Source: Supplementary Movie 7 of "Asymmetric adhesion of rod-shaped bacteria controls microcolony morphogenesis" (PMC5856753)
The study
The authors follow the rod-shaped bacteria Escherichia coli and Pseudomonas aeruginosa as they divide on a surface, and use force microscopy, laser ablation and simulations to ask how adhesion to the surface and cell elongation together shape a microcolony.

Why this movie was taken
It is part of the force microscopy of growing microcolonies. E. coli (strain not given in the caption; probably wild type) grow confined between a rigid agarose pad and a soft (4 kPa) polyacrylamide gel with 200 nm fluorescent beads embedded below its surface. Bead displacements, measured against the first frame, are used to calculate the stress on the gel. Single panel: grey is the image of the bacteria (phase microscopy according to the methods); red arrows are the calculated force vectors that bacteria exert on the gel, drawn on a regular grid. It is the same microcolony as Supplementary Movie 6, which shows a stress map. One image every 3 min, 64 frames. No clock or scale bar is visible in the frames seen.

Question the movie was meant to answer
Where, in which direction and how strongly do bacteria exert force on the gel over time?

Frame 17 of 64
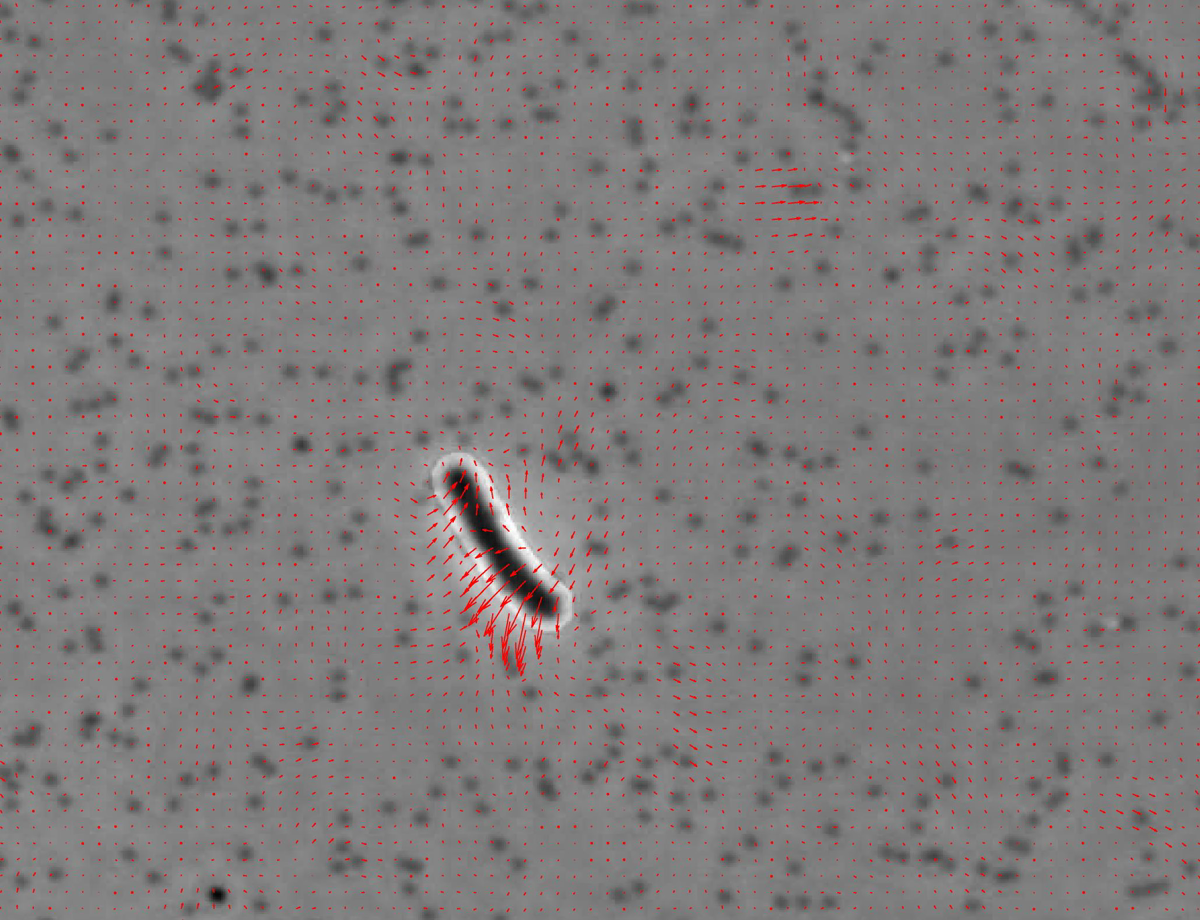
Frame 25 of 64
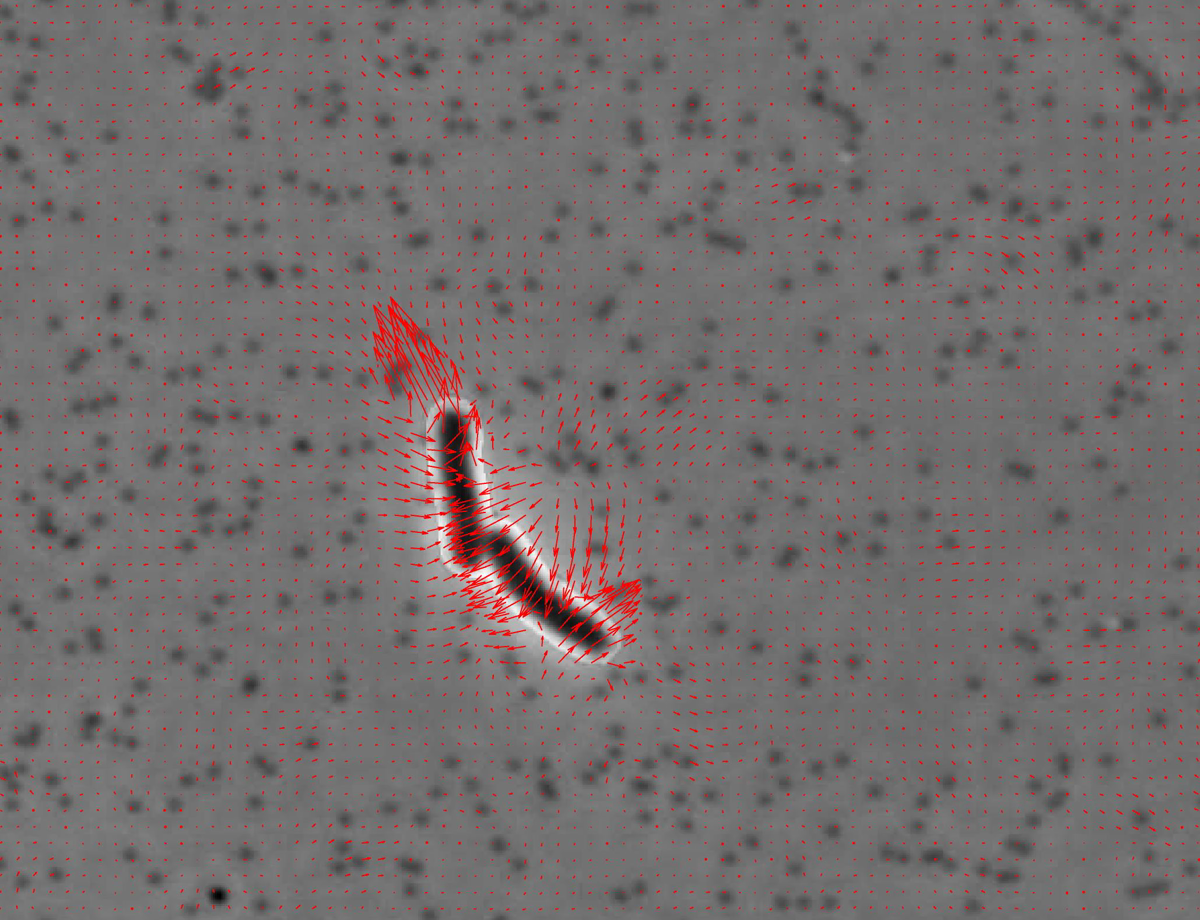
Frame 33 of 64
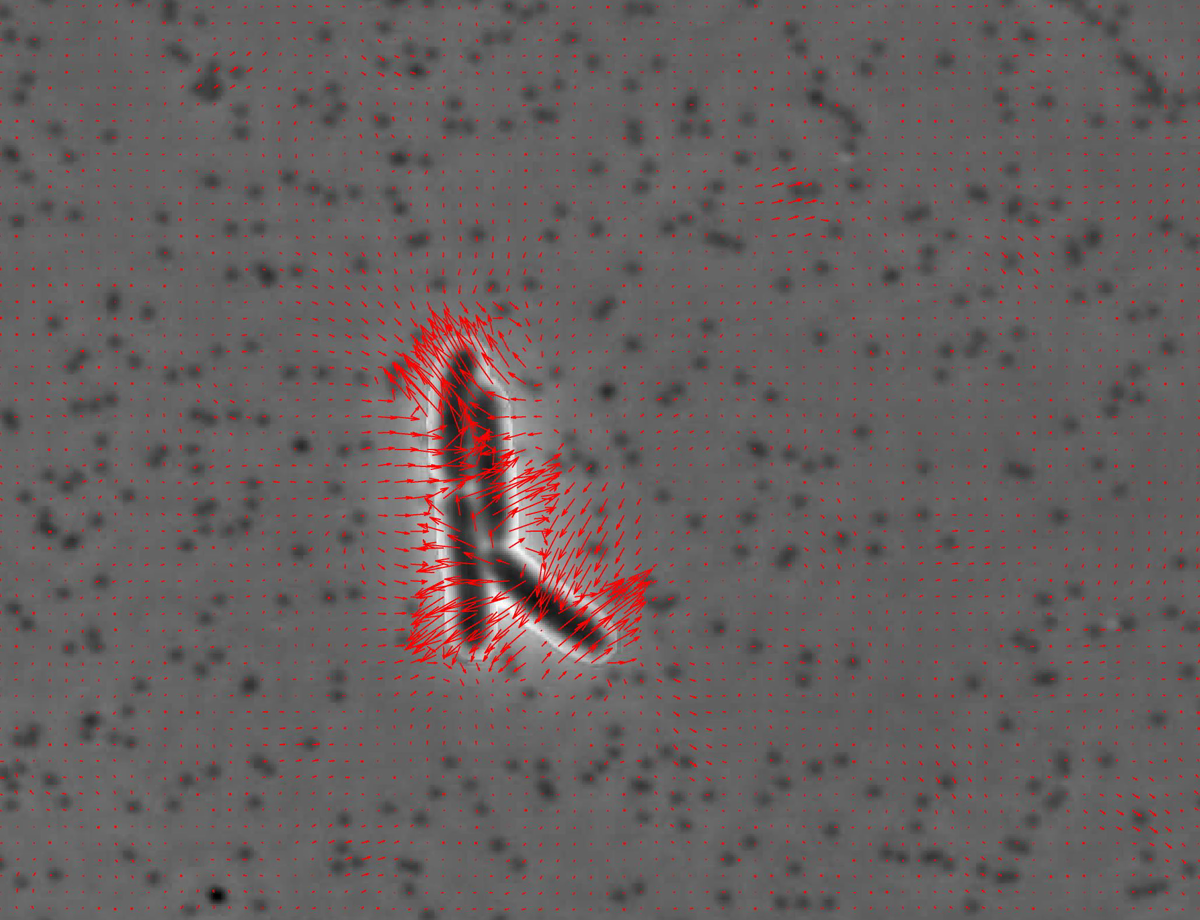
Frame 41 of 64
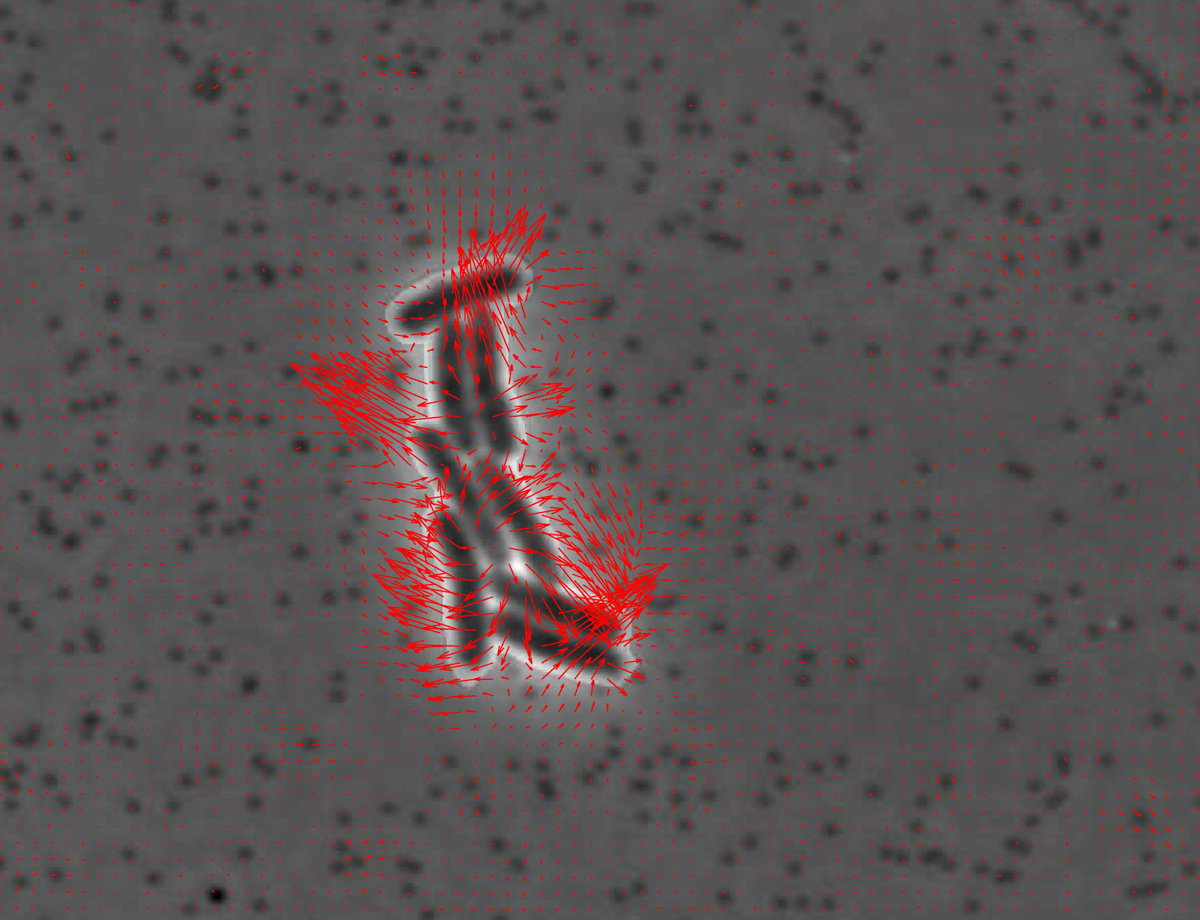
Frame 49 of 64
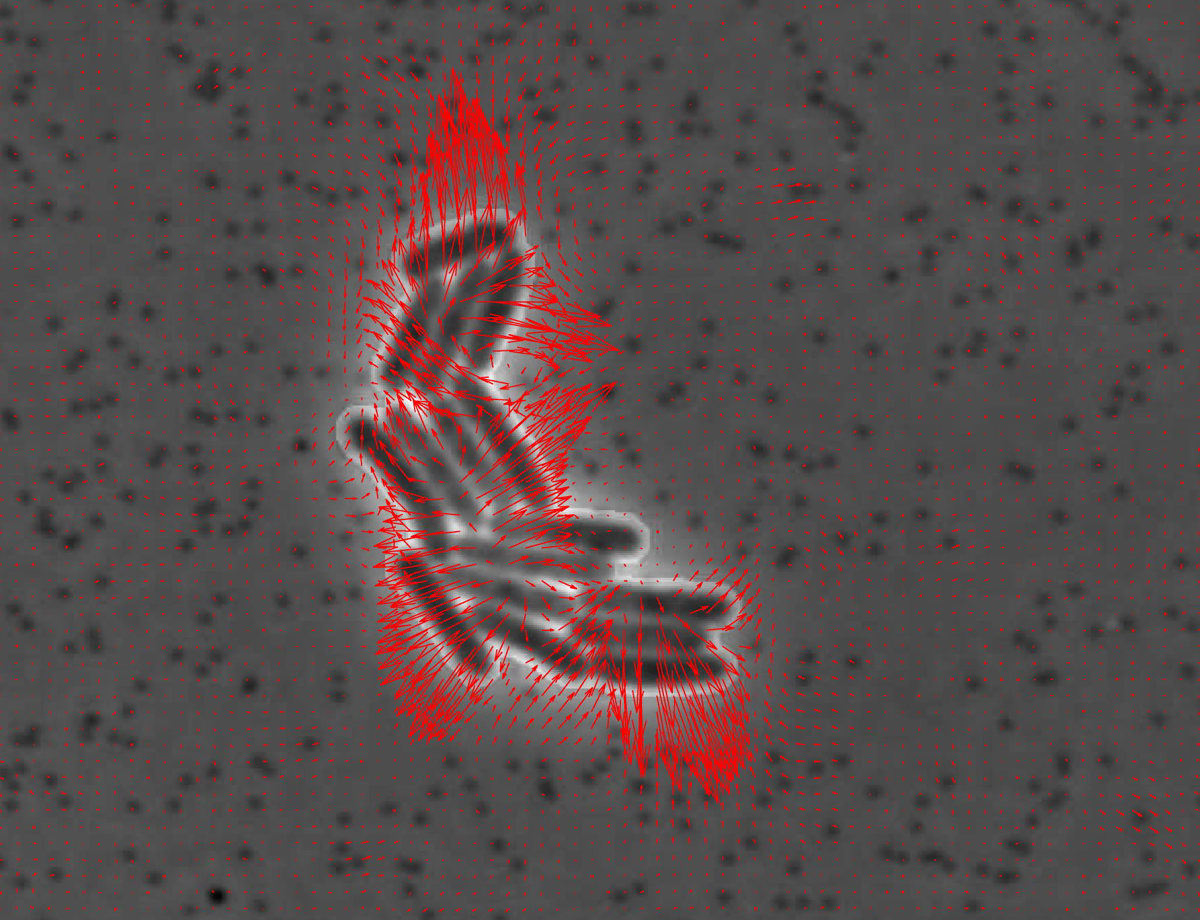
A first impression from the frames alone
A load patch beside an old pole disappears and returns at nearly the same gel position. Seen: from frame 22 to 35, long vectors point obliquely across the cell axis from this pole and end at nearly the same place in the gel. In frames 37-38 that patch is largely gone; at frame 37 the load at this pole points outward along the cell axis instead. By frames 40-41, after the oblique cell has split and its daughters lie side by side, the patch is back in nearly its old place and direction. The notes describe the axial peak and its release, but not this return. Inference: one gel position may be loaded, released and reloaded, for example by a persistent adhesive contact or by residue left on the gel. A bead cluster sits close by, so one bead group dominating the reconstruction is a serious alternative.

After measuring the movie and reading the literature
Returning force patch sits on a marker bead
A force patch under growing bacteria fades and comes back in the same place, but in this one colony force peaks tend to sit on the sparse marker beads, so the fixed place does not show a lasting adhesive contact; why the force itself fell and returned is untested.

A growing E. coli pole tugs on a soft gel, and the movie draws the calculated forces. The first reader saw one patch of force vanish and return in nearly the same place and suggested a reloaded adhesive contact or residue.

The decisive tests cannot be run here. They need the fluorescent bead images; in phase the cell hides the relevant spot. There is one event in one colony, and Movie 6 shows the same data.

The dip and return are present in the calculated stress. The arrow-free map gives 49-103 Pa at site A in frames 22-35, 34 Pa at 37, and 73-97 Pa at 38-41, over a 5-7 Pa background. The load lies at or under the cell end; only arrow tips reach out into the gel. It does not simply resume: at 38 it points almost the opposite way, at 39 along the folding daughters, and only at 40-41 in the old direction.

The sameness of place has an ordinary explanation. A dark spot, probably a marker bead, lies about 0.2 um from the peak. Across the colony, 57 of 102 peak sites lie within 0.35 um of such a spot against 25% of random footprint points. Of 72 spots newly covered by cells, 37 gained a peak within three frames, against 2% of off-spot points. Simulated forces at random positions, read through these same spots, give nearly the same coincidence (52%); dense sampling gives 18%, and sparse peaks miss the true force by a median 0.9 um. A force sliding 0.9 um past site A stays drawn at A. Low marker density is a known limit of traction microscopy.

Some measurements go against a tidy story. Nearly half the peaks are not close to a spot, and 35 covered spots gained none. Site B follows cell contact, falling as the tip withdraws and rising as it returns, but site A does not: its stress is back at 38 while its spot is 0.55 um from any cell, and low at 42-43 while it is covered. Coverage therefore does not explain why the load fell and returned. That change coincides with division and side-by-side folding, and the paper describes rupture, re-attachment and buckling, but the cause is untested.

What is seen: a dip, a return, changing directions, and a statistical preference of peaks for spots. What is inferred: that the spots are the tracked beads and that one bead fixes site A. A residue is not excluded; a fixed position on this map is not evidence for one.

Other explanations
1. Persistent adhesive contact or residue at one gel position (about 8%). For: same place; same direction at 40-41; magnitude returns at 38 with no cell outline over the spot, which a residual contact could also give. Against: near-reversal at 38 and a different direction at 39; by 40-41 the cell end over the site is the inner daughter's, not the original one; peaks across the colony favour spots.
2. Noise or drift only, no load change (about 4%). Against: changes of 30-90 Pa over a 5-7 Pa far field, coordinated with folding. For: single-frame directions near folding cells rest on few beads and could be wrong.
3. The visible cluster near (650,602)-(663,605) drives A (about 3%). Against: about 2 um away, and spot (663,605) mostly stays within about 50 nm in frames 22-36 while A is strong (noise 95th percentile 37 nm). Untested after 37, where halos disturb tracking and apparent shifts exceed 100 nm.
4. Detachment and re-attachment of poles, as in Fig. 3e: compatible with the main explanation as the source of load change; not separately tested. Remaining about 5%: unlisted causes.

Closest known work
Nearest for the cause: PMC5292691 (opened, passages): simulated traction microscopy on small adhesions; accuracy is poor at 0.33-1 bead per um2 and depends on bead position relative to the adhesion. Same sampling limit; animal focal adhesions, no bacterial data. What is left: only the count of peak-on-spot coincidence in this one bacterial movie.
Nearest for the biology: PMC5856753 (source, opened): load, drop and reload at moving poles, and re-attachment; no claim about one gel position.
PMC10719052 (opened, passages): force estimates degrade at 0.4 bead per um2; bead positions matter.
PMC9092999 (opened, passages): too low bead density loses traction information.
PMC5813032 (opened, passages): too few markers cause aliasing and underestimated force.

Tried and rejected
My first account, that the return at A happens because a cell end re-covers its spot, is withdrawn: stress is back at 38 with the spot uncovered and low at 42-43 with it covered. Tracking phase spots: 40 far spots are stable (14-16 nm rms per axis), near-cell spots are halo-disturbed, spot A hidden (a check printed nothing). A first spot list included grid dots, and clock text was counted as sites; both removed. A first colony mask filled the whole image; redone. Offset scan: best stress/spot alignment within 4 px of zero (made with that first list).

